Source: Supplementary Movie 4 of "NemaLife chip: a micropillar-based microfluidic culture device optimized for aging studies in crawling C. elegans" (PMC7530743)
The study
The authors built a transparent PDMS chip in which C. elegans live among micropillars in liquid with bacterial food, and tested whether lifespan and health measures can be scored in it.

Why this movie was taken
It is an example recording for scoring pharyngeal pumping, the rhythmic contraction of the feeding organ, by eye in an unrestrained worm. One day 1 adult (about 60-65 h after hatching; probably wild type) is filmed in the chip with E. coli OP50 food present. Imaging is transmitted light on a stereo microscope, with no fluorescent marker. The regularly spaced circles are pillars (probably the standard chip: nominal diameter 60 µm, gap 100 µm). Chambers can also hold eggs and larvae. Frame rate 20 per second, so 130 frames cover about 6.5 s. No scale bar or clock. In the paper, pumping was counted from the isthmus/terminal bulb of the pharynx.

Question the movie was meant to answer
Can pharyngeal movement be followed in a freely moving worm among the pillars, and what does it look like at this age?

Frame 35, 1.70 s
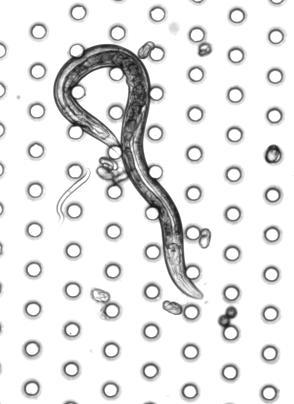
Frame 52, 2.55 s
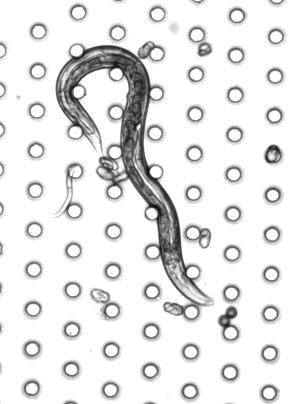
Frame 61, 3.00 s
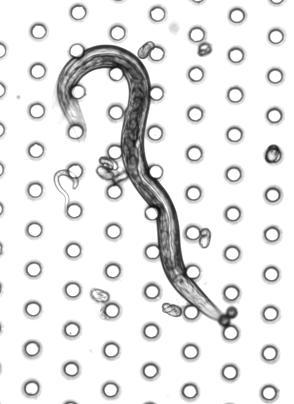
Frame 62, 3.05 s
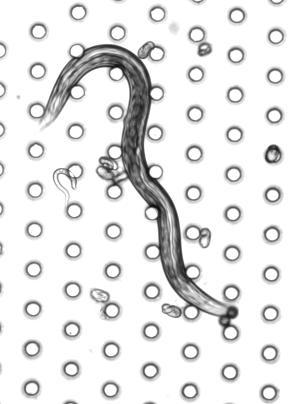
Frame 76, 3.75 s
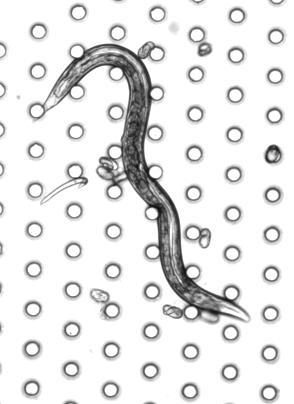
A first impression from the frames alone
Snap release of a hooked tail with a simultaneous surge of the trunk. Seen: the tail is hooked at 2.90 s, blurred at 3.00 s and swung outward and straightened by 3.05 s, then nearly still at 3.10 s. The notes measured the trunk and pharynx-intestine border jumping headward in the same frame by several times their usual step, while the larva did not jump. Inference: a caught tail stores bending strain and brakes crawling, and release converts it to motion. Muscle contraction could contribute; 50 ms sampling cannot separate them.

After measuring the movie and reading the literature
Worm's caught tail slips free; body lurches once
In one worm, a tail hooked on a pillar whipped free twice in 6.5 s, and the trunk lurched forward in only one of the two releases, at a moment when the film probably lost a frame; the cause was not tested.

What speaks against the finding comes first. The worm's tail slips past a pillar twice in this movie, and the trunk surges in only one of the two. At the second slip (frames 122-124) the tail smears and whips in the same way, but the trunk moves back 0.3 px and then speeds up gradually to 2.2 px per frame. The second hook looks shallower, which might explain the difference, but I did not measure it. No other movie can add a count: 0 of 4 shows a resolvable release. The tests that would show cause, such as faster filming or relaxed worms released from the same bend, cannot be run here.

What is seen at the first slip is real motion. The adult crawls forward with its tail hooked between two pillars. By frame 60 only the tapered tip still bears on the lower pillar; frame 61 is a smear; in frame 62 the tail lies straight and outward, and stays there. Texture matched along the straightened trunk gives steps of 1.6 and 1.1 px before, 7.6 px at 61-62, then 3.0, 2.0 and 1.3 px. Five stations agree within 0.7 px, so the trunk slid nearly as one piece. Pillars and an egg did not move.

The size and order of events are less secure than the first reader thought. The larva did jump: its frame difference at 61-62 is 1.6 times its neighbours. Similar joint jumps of larva and head occur at 14 frame pairs, many of them six apart. I read these as dropped frames, although 61-62 lies off the regular rhythm. Spread over 100 ms, the surge is 2-3.5 times normal crawling, not sevenfold. It is still there in the next step, 3.0 px, where the larva shows no gap. The tail is smeared in frame 61 while the trunk's measured step is ordinary, but trunk sharpness has already fallen in that frame, so tail-first order is not established. Nor does the hook clearly brake crawling: the trunk is slower after the transient than before release.

Elastic unhooking plus loss of a holding contact, on top of crawling, is my preferred account at about 55%. Active muscle is the main rival at about 30%. Nothing in the source-paper passages, supplement text or figures 2, 9 and 10 that I examined reports it. The nearest paper opened, PMC2430527, already has worms turning post contact into forward motion. What is left is one lurch in one worm: ordinary physics, low interest.

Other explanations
1) Active muscle as the main cause, about 30%. For: the worm was already crawling forward; after the second slip the trunk speeds up gradually over about three steps, as active crawling would; tail and trunk may start in the same exposure. Against: I see no travelling bend in the frames, but 50-100 ms sampling cannot exclude one.
2) Missing frames make ordinary crawling look like a jump: about 10% as the whole story, about 80% as a contributor. For: the larva also steps 1.62 times more. Against: one missing frame accounts for about 2-3.5 px of 7.6; frame 62 is smeared along the trunk; the 62-63 step, with no larval jump, is 3.0 px.
3) Defecation-type contraction, about 3%. Against: near-uniform slide at five stations.
4) Stage motion, flow or codec artefact, about 2%. Against: pillars and egg are still.

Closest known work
Nearest opened: PMC2430527 (passages read). Worms in agar post arrays push off posts on both sides and move with little slip. Same: post contact turns bending into forward motion. Differs, and all that is left as new: a tail caught on a post and let go, with one trunk lurch; the passages returned do not describe it.
PMC4277086 (passages read): in water, drag on the worm is predicted to be small beside the elastic forces of bending. Same: makes quick passive straightening expected. Differs: no obstacles.
Not opened, search-result openings only: PMC12831010 (centipedes in post lattices; obstacles cause drag and give thrust), PMC10410216 (passive viscoelastic body in undulation), PMC4657007 (defecation coupled to locomotion). Papers I recall on worm mechanics in post lattices did not come up in the searches and are leads only.

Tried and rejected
53-54 (3.5 px) as a further release: it sits on the 6-pair rhythm and the head jumps 1.59 times there, so a dropped frame is likely, although the larva rises only 1.21 times. Patch tracking on the featureless tail bend was dropped for the midline method. Body length was not measured because the tail is smeared and the head lies at debris. Recoil speed cannot be measured: the tail crosses in one or two exposures.

